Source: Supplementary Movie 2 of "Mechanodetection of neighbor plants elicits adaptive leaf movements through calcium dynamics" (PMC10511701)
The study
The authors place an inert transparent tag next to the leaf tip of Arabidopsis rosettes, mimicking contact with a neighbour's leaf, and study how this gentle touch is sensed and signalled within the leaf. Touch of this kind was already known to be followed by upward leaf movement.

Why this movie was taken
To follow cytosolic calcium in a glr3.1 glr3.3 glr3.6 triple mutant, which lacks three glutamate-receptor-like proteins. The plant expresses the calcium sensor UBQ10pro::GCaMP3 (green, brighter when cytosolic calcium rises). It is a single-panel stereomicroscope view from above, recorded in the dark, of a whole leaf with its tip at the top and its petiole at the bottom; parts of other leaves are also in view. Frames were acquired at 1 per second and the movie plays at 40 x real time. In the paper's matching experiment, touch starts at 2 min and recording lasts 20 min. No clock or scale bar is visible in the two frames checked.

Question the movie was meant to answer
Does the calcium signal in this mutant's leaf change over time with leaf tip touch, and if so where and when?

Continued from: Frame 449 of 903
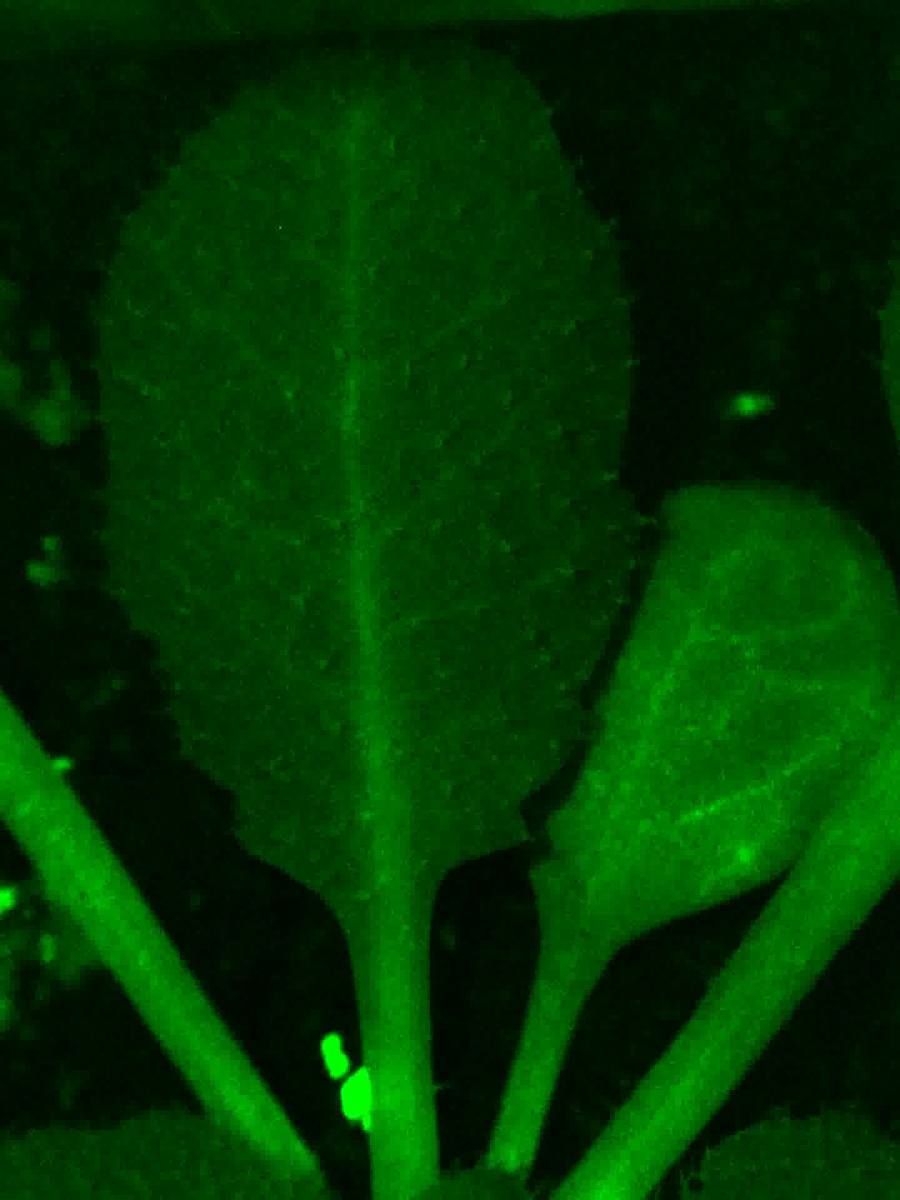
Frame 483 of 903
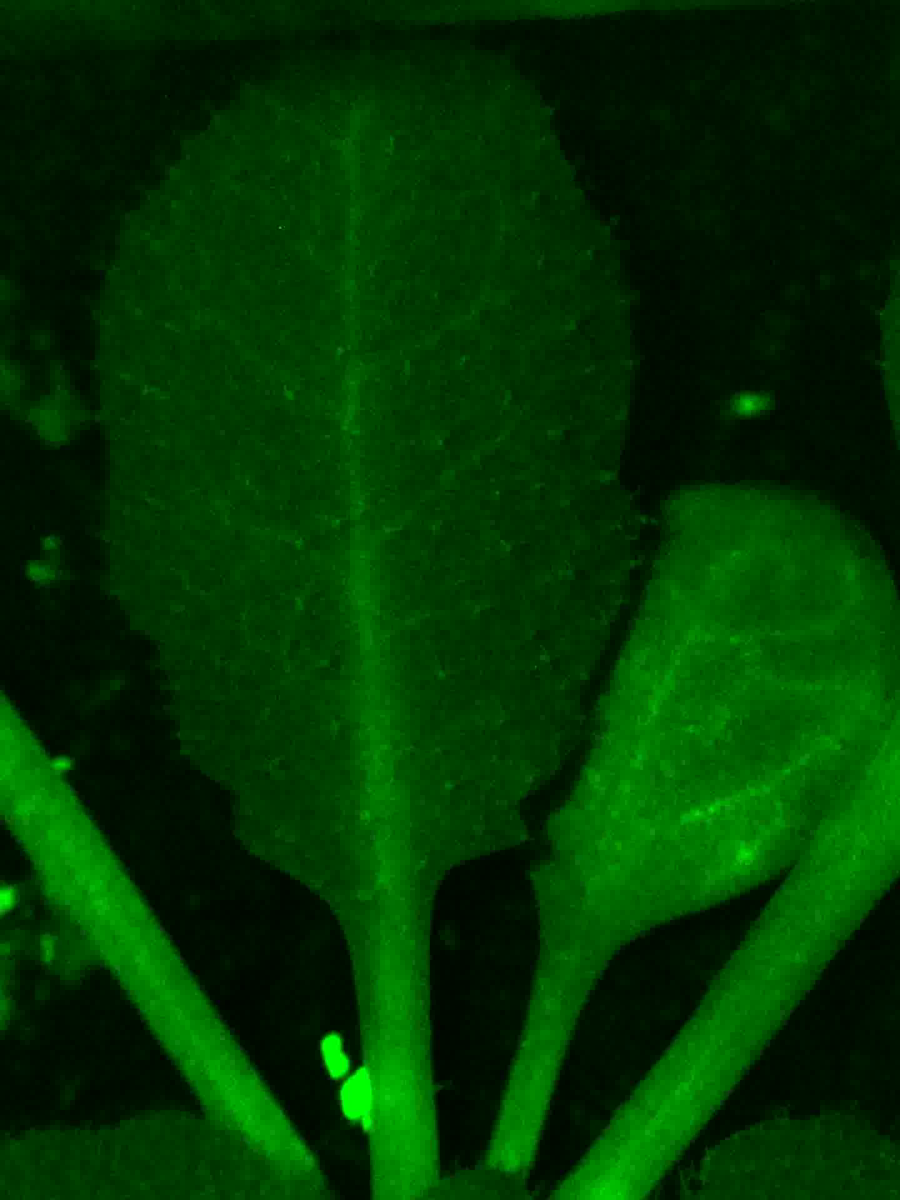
The touched leaf holds its raised calcium in the blade while the last of the slow rise reaches its lower midrib and petiole, nearly nine minutes after contact if the recording spans 20 minutes. GCaMP3 signal in the blade stays within a couple of per cent, so there is no real recovery, and the lower midrib and petiole still gain slightly. Side veins joining the midrib become a little more distinct from about mid-interval, probably because vein-associated cells hold slightly more calcium, though slight dimming between the veins could add to this.

The side veins emerge together rather than in tip-to-base order, and the tip holds steady. This is the stage at which the paper's wild-type movie shows a bright zone growing beside the tag, and none appears here, which is the first informative sign that this mutant lacks that response.

The untouched petioles that brightened earlier continue to gain slightly and the smooth neighbour keeps its vein-like pattern, so slow local rises are still in progress outside the touched leaf.

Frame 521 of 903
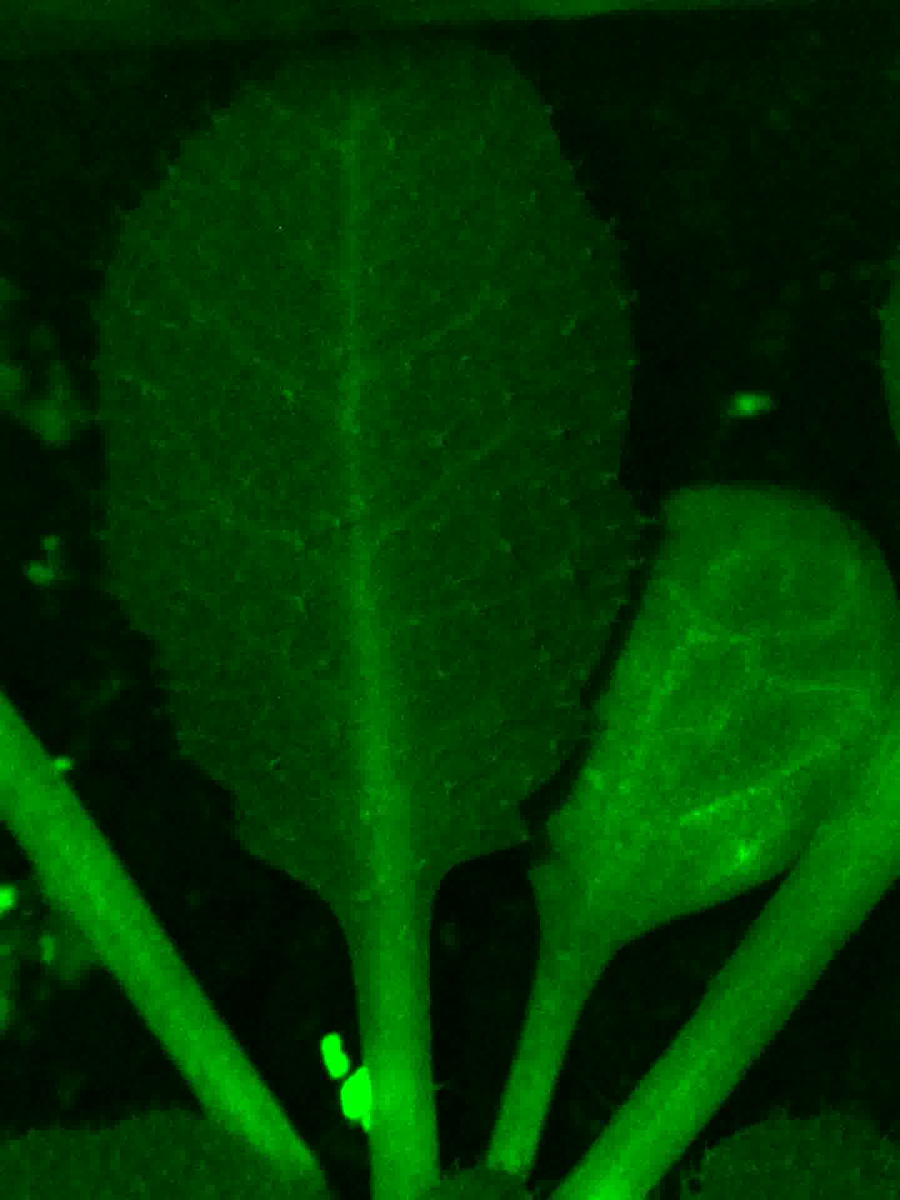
The touched leaf settles at its new, higher calcium level, about nine and a half minutes after contact if the recording spans 20 minutes. Its tip and midrib keep a nearly level GCaMP3 signal, the petiole completes its slow gain, and no new front crosses the blade. No bright zone forms beside the tag, although the paper's wild-type movie shows one by this time. Side veins look marginally clearer at the end, but they show no tip-to-base order, so they are not evidence of a relayed vascular signal.

The untouched neighbour keeps its stationary network, with slightly darker tissue inside some loops, and its spot near the lower margin gains a little. Cells beside its veins may be holding calcium higher than cells between them, although thicker tissue or more sensor along the veins could give the same pattern. A pattern lasting minutes without travelling looks more like local regulation than a relayed wave, and it has no visible link to the tip contact.

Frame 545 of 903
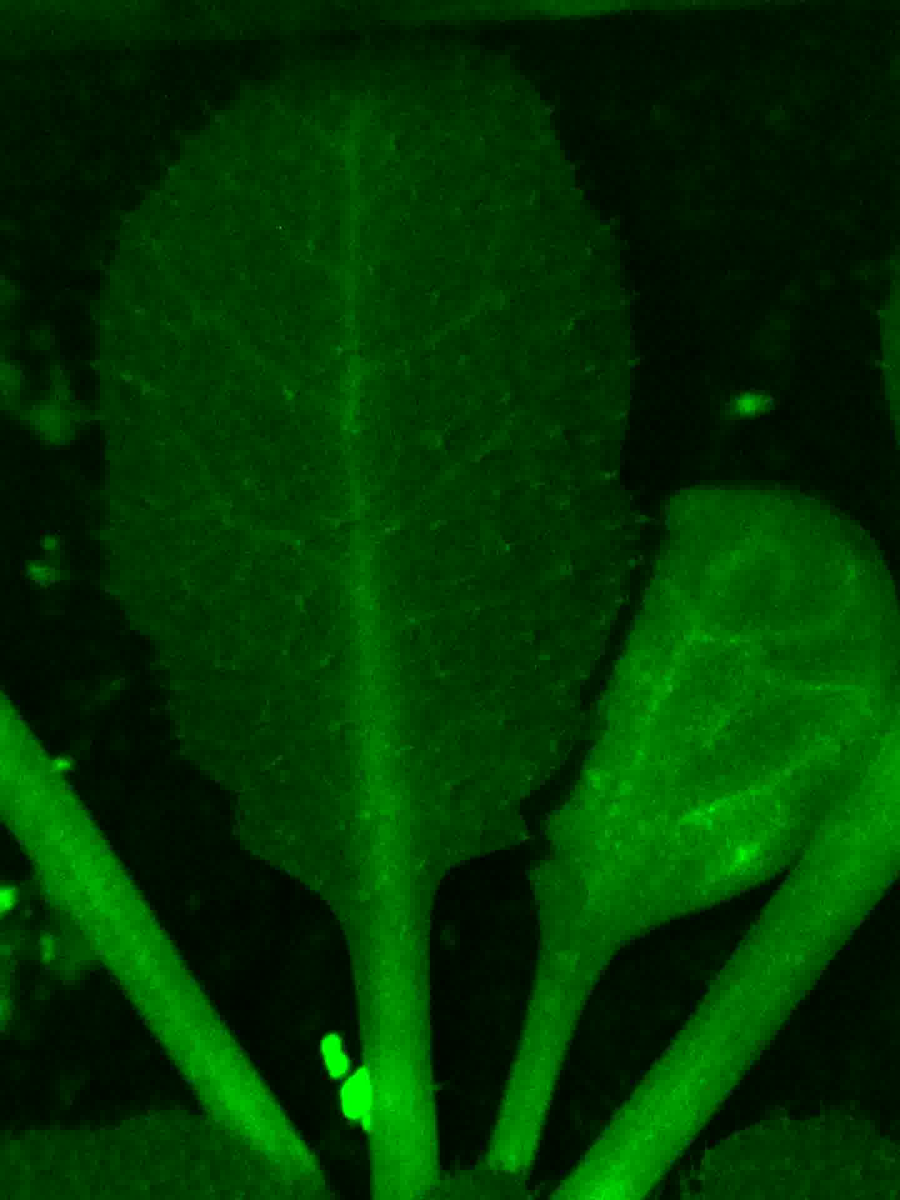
The touched leaf stays at its steady calcium level, about ten minutes after contact if the recording spans 20 minutes. GCaMP3 signal in its tip, midrib and petiole holds nearly constant, and no front leaves the contact site. Side veins on the half away from the smooth neighbour look a little clearer at the end, but this is within their frame-to-frame variation. A late touch signal is therefore increasingly unlikely in this mutant, although a weak change confined beneath the tag could still be missed.

The untouched neighbour may be gaining a little calcium in its basal blade and along the margin facing the touched leaf. Signal there looks slightly stronger and patchier late in the interval, and the tissue beside its lower vein contrasts less with the vein itself. If real, cells between the veins are probably taking in or releasing calcium locally, so the steady state I described is not completely fixed. The change is close to the flicker, and nothing crosses from one leaf to the other.

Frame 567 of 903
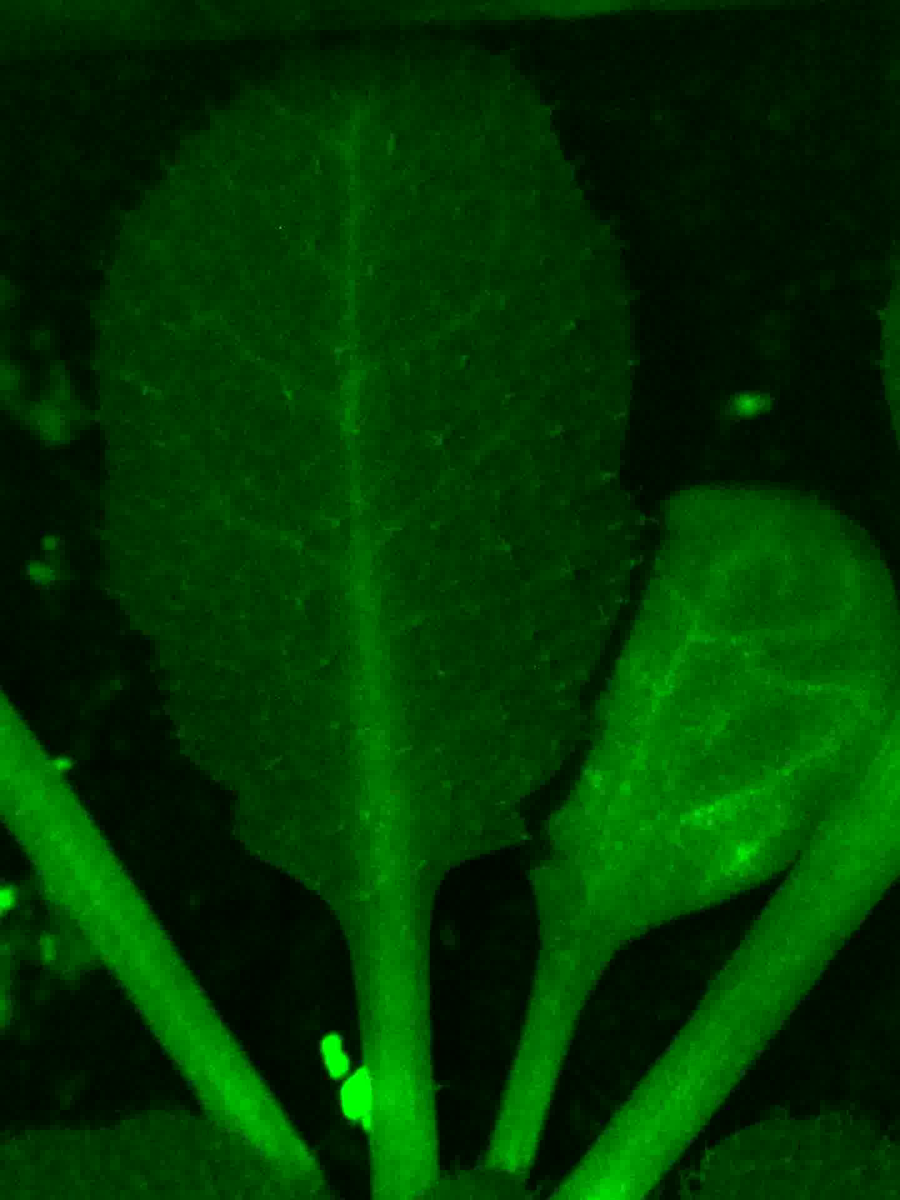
The touched leaf shows no new calcium response, roughly ten and a half minutes after contact if the recording spans 20 minutes. GCaMP3 signal in its tip, midrib and petiole stays level, and the small differences along its side veins come and go. No bright zone forms beside the tag, so the mutant still gives no sign of the delayed tip response seen in the paper's wild-type movie.

The untouched neighbour's calcium gain in its basal blade keeps growing slowly. The bright spot near the lower margin and a small group of cells at the basal margin facing the touched leaf both strengthen by a few per cent, while the loop near its tip softens into the surrounding tissue. Groups of cells are probably setting their own balance between calcium entry and removal, so one region can climb as another stays level. The spots and the lower vein hold their places, which argues against a travelling wave, but the softened loop is close to the flicker and could partly reflect loss of fine contrast.

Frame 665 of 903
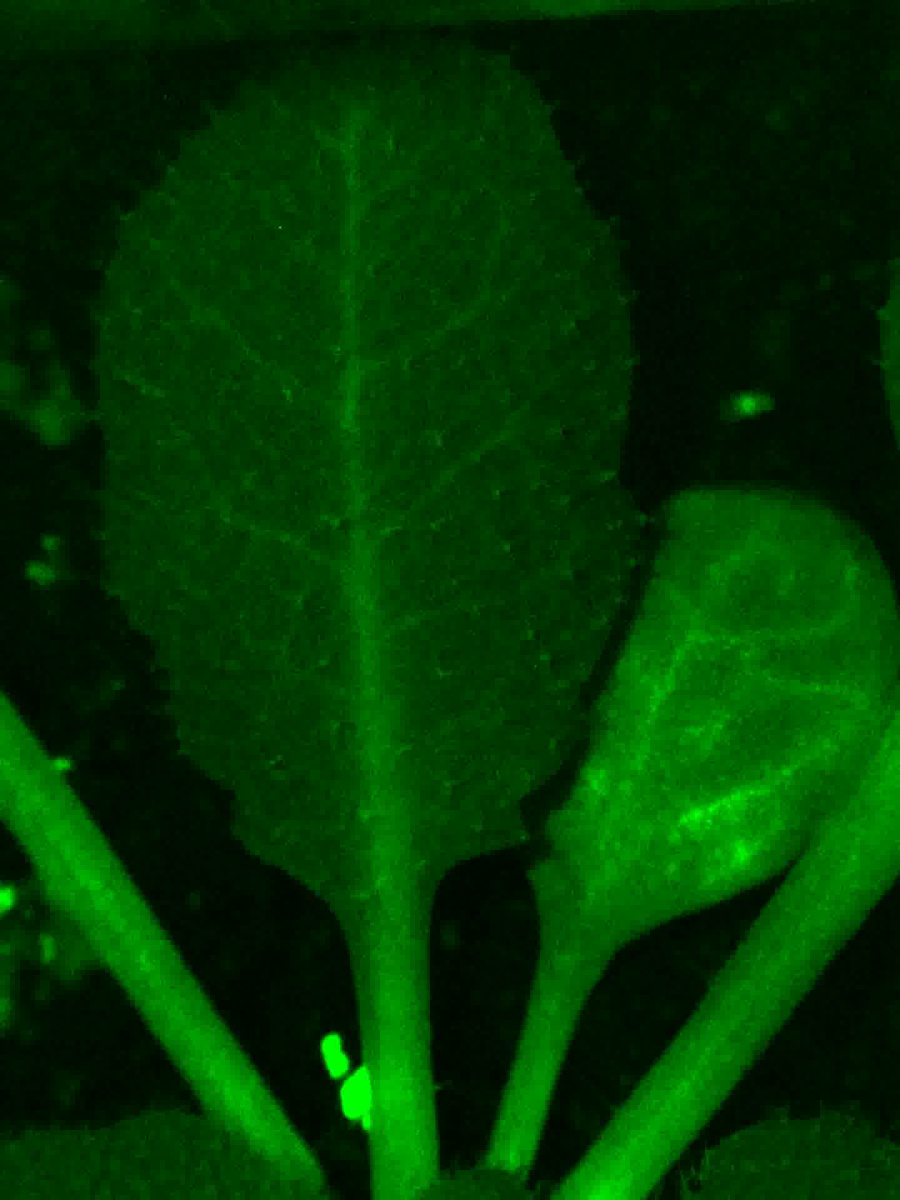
The untouched neighbour's basal blade gains more calcium, in stationary cell groups. GCaMP3 signal strengthens along its lower vein, the bright spot near the lower margin broadens into a patch, and a compact group of cells at the basal margin facing the touched leaf also brightens, each by roughly 10-15% above background. Most of the gain is reached soon after mid-interval and then held, so the growth noted earlier speeds up and levels off. The basal margin becomes more speckled, while the petiole below hardly changes. Cells there are probably letting in or releasing calcium faster than pumps clear it. Because the signal builds in place, neither a vascular relay nor tip contact needs to be involved, and these three GLRs are not required.

The touched leaf launches no new wave, almost 13 minutes after contact if the recording spans 20 minutes, and no bright zone forms beside the tag. Its side veins are now clearer on both halves: they gain slightly while the tissue between them stays level, so vein-associated cells may hold more calcium. They sharpen together, without tip-to-base order. The paper's trichome-less gl1 movie shows a similar slow emergence of veins, so this is not peculiar to the GLR mutant.

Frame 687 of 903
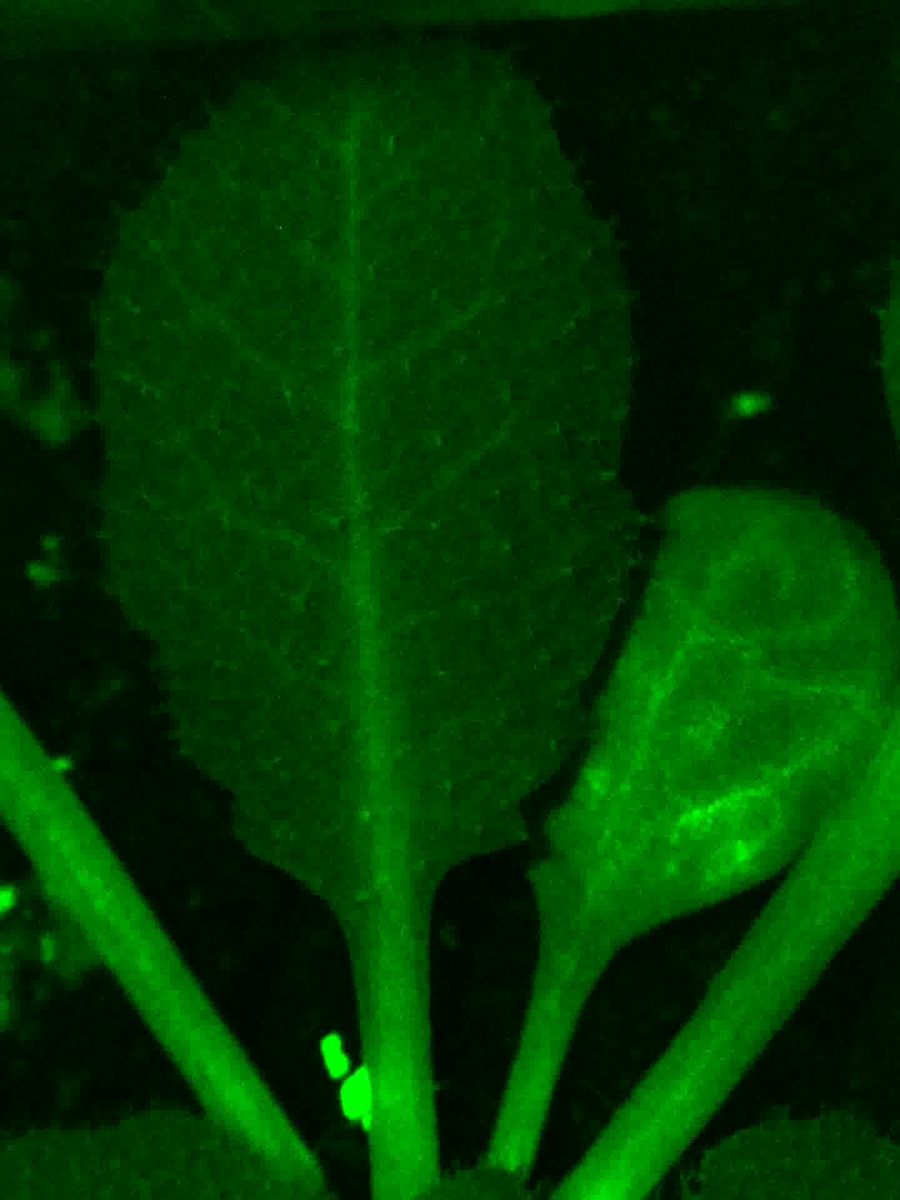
The neighbour's basal blade probably holds its raised calcium rather than gaining more. GCaMP3 signal stays strong along the inner part of the lower vein and in the patch near the lower margin, so calcium entry or release there seems to be roughly matched by removal. From about mid-interval a faint loop stands out between this vein and the patch, around slightly darker tissue. It could mean that cells inside the loop are clearing calcium sooner than those around it, though it is close to the flicker. The lines in the tip half soften slightly, so the leaf's regions still seem to be regulated separately. The loop does not widen and the patch does not move, which again points to local activity that needs none of the three GLRs.

The touched leaf shows no new response, just over 13 minutes after contact if the recording spans 20 minutes. Its tip, midrib and petiole hold level, and its side veins become no clearer, so the slight vein-associated change I described has not developed into a signal.

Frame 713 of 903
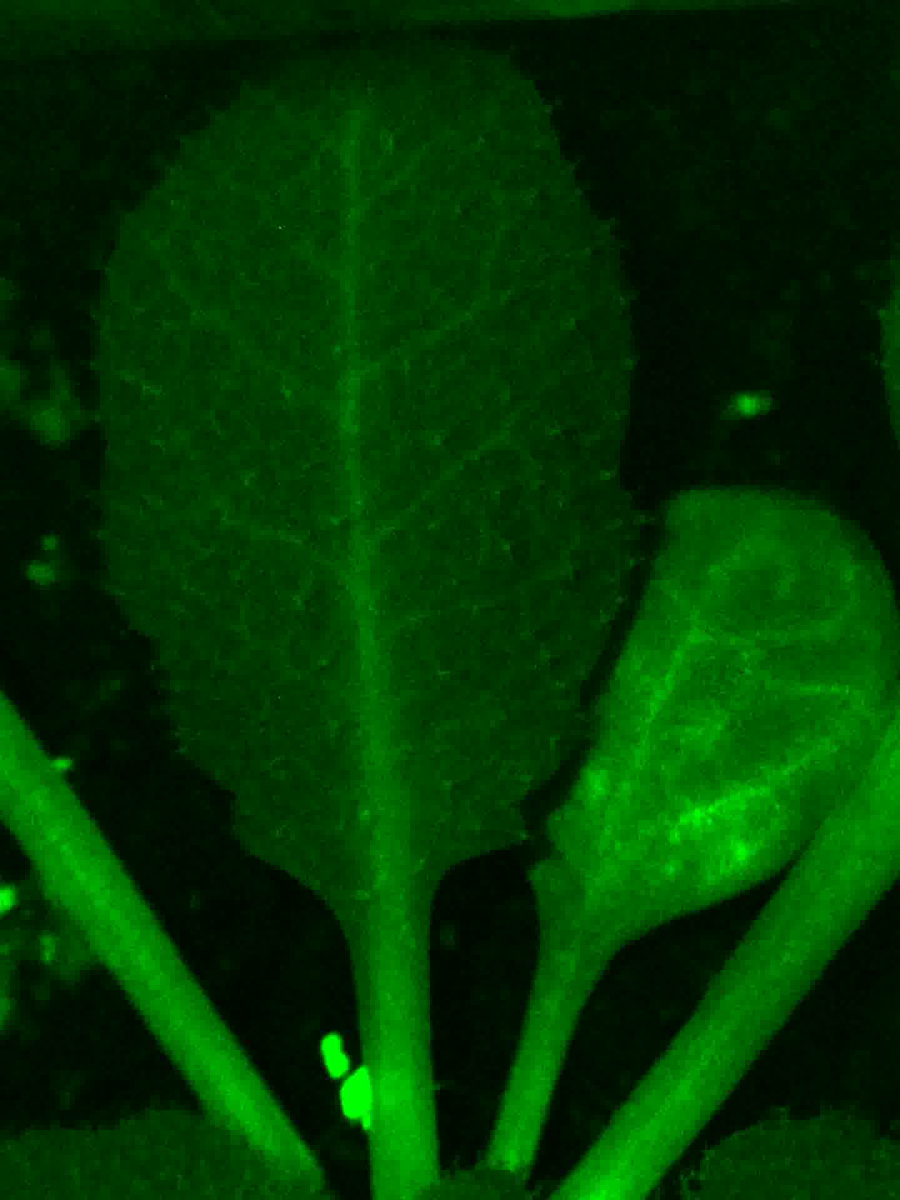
The neighbour's raised calcium fills in across its basal blade without draining from the brightest cells. The inner part of the lower vein and the spot near the lower margin keep their GCaMP3 signal, and the tissue between them brightens slightly, mainly from mid-interval on, so the two begin to merge into one diffuse patch. Cells in the gap may be admitting or releasing calcium as well, either through short-range spread or simply by joining later. This weakens my idea that cells inside the faint loop were clearing calcium sooner, because the loop's interior fills in. The patch does not advance toward the petiole or leaf tip, so it remains local activity without the three GLRs.

The touched leaf still shows no new response, nearly 14 minutes after contact if the recording spans 20 minutes. Its tip, midrib and petiole hold level, and its slightly clearer fine veins are within the flicker.

